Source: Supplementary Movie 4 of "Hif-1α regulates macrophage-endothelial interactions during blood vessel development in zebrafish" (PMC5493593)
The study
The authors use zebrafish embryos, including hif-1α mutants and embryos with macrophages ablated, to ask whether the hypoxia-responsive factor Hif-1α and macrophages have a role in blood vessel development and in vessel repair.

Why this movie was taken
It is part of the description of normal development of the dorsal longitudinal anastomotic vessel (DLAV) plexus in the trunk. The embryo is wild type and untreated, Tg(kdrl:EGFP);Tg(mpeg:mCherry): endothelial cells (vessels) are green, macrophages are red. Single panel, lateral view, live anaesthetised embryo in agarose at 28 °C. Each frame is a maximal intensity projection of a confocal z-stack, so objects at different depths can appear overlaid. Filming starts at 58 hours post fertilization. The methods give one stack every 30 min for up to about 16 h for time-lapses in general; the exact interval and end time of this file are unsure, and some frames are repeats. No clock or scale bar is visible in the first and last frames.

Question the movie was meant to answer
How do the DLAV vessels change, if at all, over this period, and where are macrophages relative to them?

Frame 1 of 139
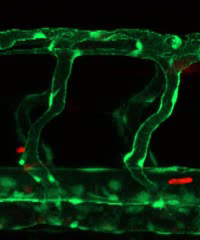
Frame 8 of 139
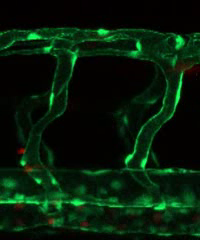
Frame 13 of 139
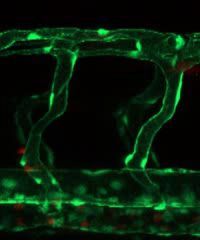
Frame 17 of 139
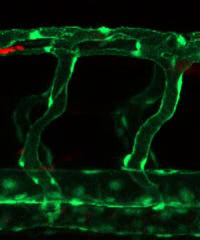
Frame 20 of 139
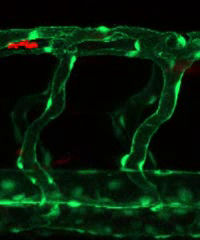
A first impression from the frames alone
One of two parallel DLAV channels collapses, thins and retracts from one end while its partner enlarges. Seen: two channels flank a long slit at first. From about frame 69 the lower becomes thin strands. Late on, the remaining strand is lost from the second-vessel end and only a stub at the first vessel remains by frame 135. The upper channel becomes taller. Established: pruning in other zebrafish beds goes through lumen loss and cell incorporation into neighbouring vessels. Inference: competitive flow-dependent pruning. One-ended withdrawal suggests the second-vessel junction lets go first and the cells join the first-vessel side, where a kdrl-positive sheet spreads in frames 131-133.

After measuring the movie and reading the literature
Side vessel narrows, breaks and is pruned
In one normal zebrafish embryo, the fainter of two side-by-side vessels along the back narrows to a thread, breaks between its two ends and disappears while its neighbour stays open, which is the vessel regression the authors made this movie to show.

Between two near-side intersegmental vessels the dorsal vessel starts as two parallel channels; the lower, fainter one is lost and the upper stays. This is one segment in one embryo, 1 of 2 lower segments in view, and no other movie offers a replicate. The tests that would show its cause (raw stack, flow, nuclei or junctions, macrophage ablation) cannot be run on these files.

What is seen: after registration, green in the lower band holds at 32-39 units through stack 8, is 24 at stack 11 and 6 at the end. Its mid-span height falls from 7-10 pixels to 3 by stack 13, then to nothing. An equally faint neighbouring segment stays near its starting level until stack 19, and a deeper intersegmental vessel does not dim. That argues against bleaching or a general focus shift, although the neighbour dips in the last three stacks and a local depth change is not excluded.

Two parts of the reader's account are not upheld. The strand does not simply let go at the second vessel: at stack 20, with no macrophage in the way, a gap lies inside the span with a remnant on each side. It is nearer the second vessel and the first-vessel stub lasts longest, so the reader saw a real asymmetry. The stub's end is a compression block. The kdrl-positive sheet is present in one stack, on the upper channel, and gives no evidence that strand cells moved there.

The upper channel widens from 10-11 to 16-17 pixels, mostly before and during the thinning. That fits flow shifting to it, and also growth. Flow is not visible here.

Ordinary pruning explains this best. The same order of steps is known in the subintestinal plexus (PMC4401649), and low-flow loops are preferentially lost in the midbrain (PMC3419171).

The source paper reports the event: its text says the non-perfused vessel regresses while the perfused one is preserved, and Fig. 6b shows this segment. The supplement adds nothing on pruning.

The timing of macrophages is only a weak lead. Clear dimming starts at stack 11 in 2 of 4 windows, and the first overlap with the strand is at stack 12; overlap in stacks 17-19 lies where the cord opens. But macrophages were within 5-9 pixels at stacks 8-10, before the onset, so an unseen earlier contact is possible. I withdraw my earlier statement that they arrive too late to start the collapse. The data neither support nor exclude the authors' suggestion that macrophages guide pruning.

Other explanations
1. Depth or roll artefact. About 8%. For: dim vessel, maximal projection, dorsal and ventral regions drift differently, left segment dims somewhat at the end. Against: far-side ISV undimmed; the loss opens a gap rather than fading evenly. Needs the raw stack.

2. Macrophage involvement, which the authors suggest. About 25% as a contributor to the break, about 10% as initiator. For: overlap at the gap in stacks 17-19; near misses of 5-9 px at stacks 8-10, just before the onset. Against: no overlap seen before the onset; projection overlap is not contact; macrophages over or beside the left segment (stacks 2-4, 6, 10) are not followed by its quick loss, though it dims late.

3. One-ended retraction from the second vessel, as first written. About 10%. For: the gap lies nearer that vessel and the other stub lasts longest. Against: a right-hand remnant at stacks 18-20.

4. Loss of fluorescence or compression alone. Under 3%. Against: mostly steady controls. Compression does set the stub's blocky end.

5. Endothelial death rather than cell movement. About 15% as a contributor. Fragments are not seen, but sampling is too coarse to exclude it.

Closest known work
Nearest: PMC5493593 (source, opened): the same event, in this movie and Fig. 6b. Left over: widths, the internal break site, and stack-by-stack macrophage distances, all from one segment.

PMC4401649 (passages read): zebrafish subintestinal plexus. Type I pruning is lumen collapse, then cells moving to opposing sides. Same order, different bed, with junction labels lacking here.

PMC4401640 (passages read): selection, stenosis, retraction, resolution, in mouse retina and zebrafish ISVs.

PMC3419171 (passages read): zebrafish midbrain; low-flow loop segments thin, collapse and vanish, with cells moving into unpruned segments. Same as the reader's inference, with flow measured.

PMC3795766 (passages read): eye vessel pruning, normal after pu.1 knock-down, so macrophage-independent there.

PMC6028026 (passages read): zebrafish wounds; late macrophage ablation leaves more vessels.

PMC8318303 (abstract only): caudal vein pruning with a growing flow difference between two vessels.

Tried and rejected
One-ended withdrawal: not upheld, a right-hand remnant persists. Spreading sheet as sink for strand cells: 1 stack only, on the upper channel. Global dimming or focus loss: not upheld by far ISV and left segment, though the left dims late. My own earlier statement that macrophages come too late to start the collapse: withdrawn, because a wider search found them 5-9 px away at stacks 8-10. Perfusion from lumen texture: not attempted. Hours: dropped, interval inconsistent with Fig. 6b. Fixed-threshold height at x80-90, x112-122 and x15-30: not usable throughout, since the band there merges with other walls; mid-span height and intensity were used.

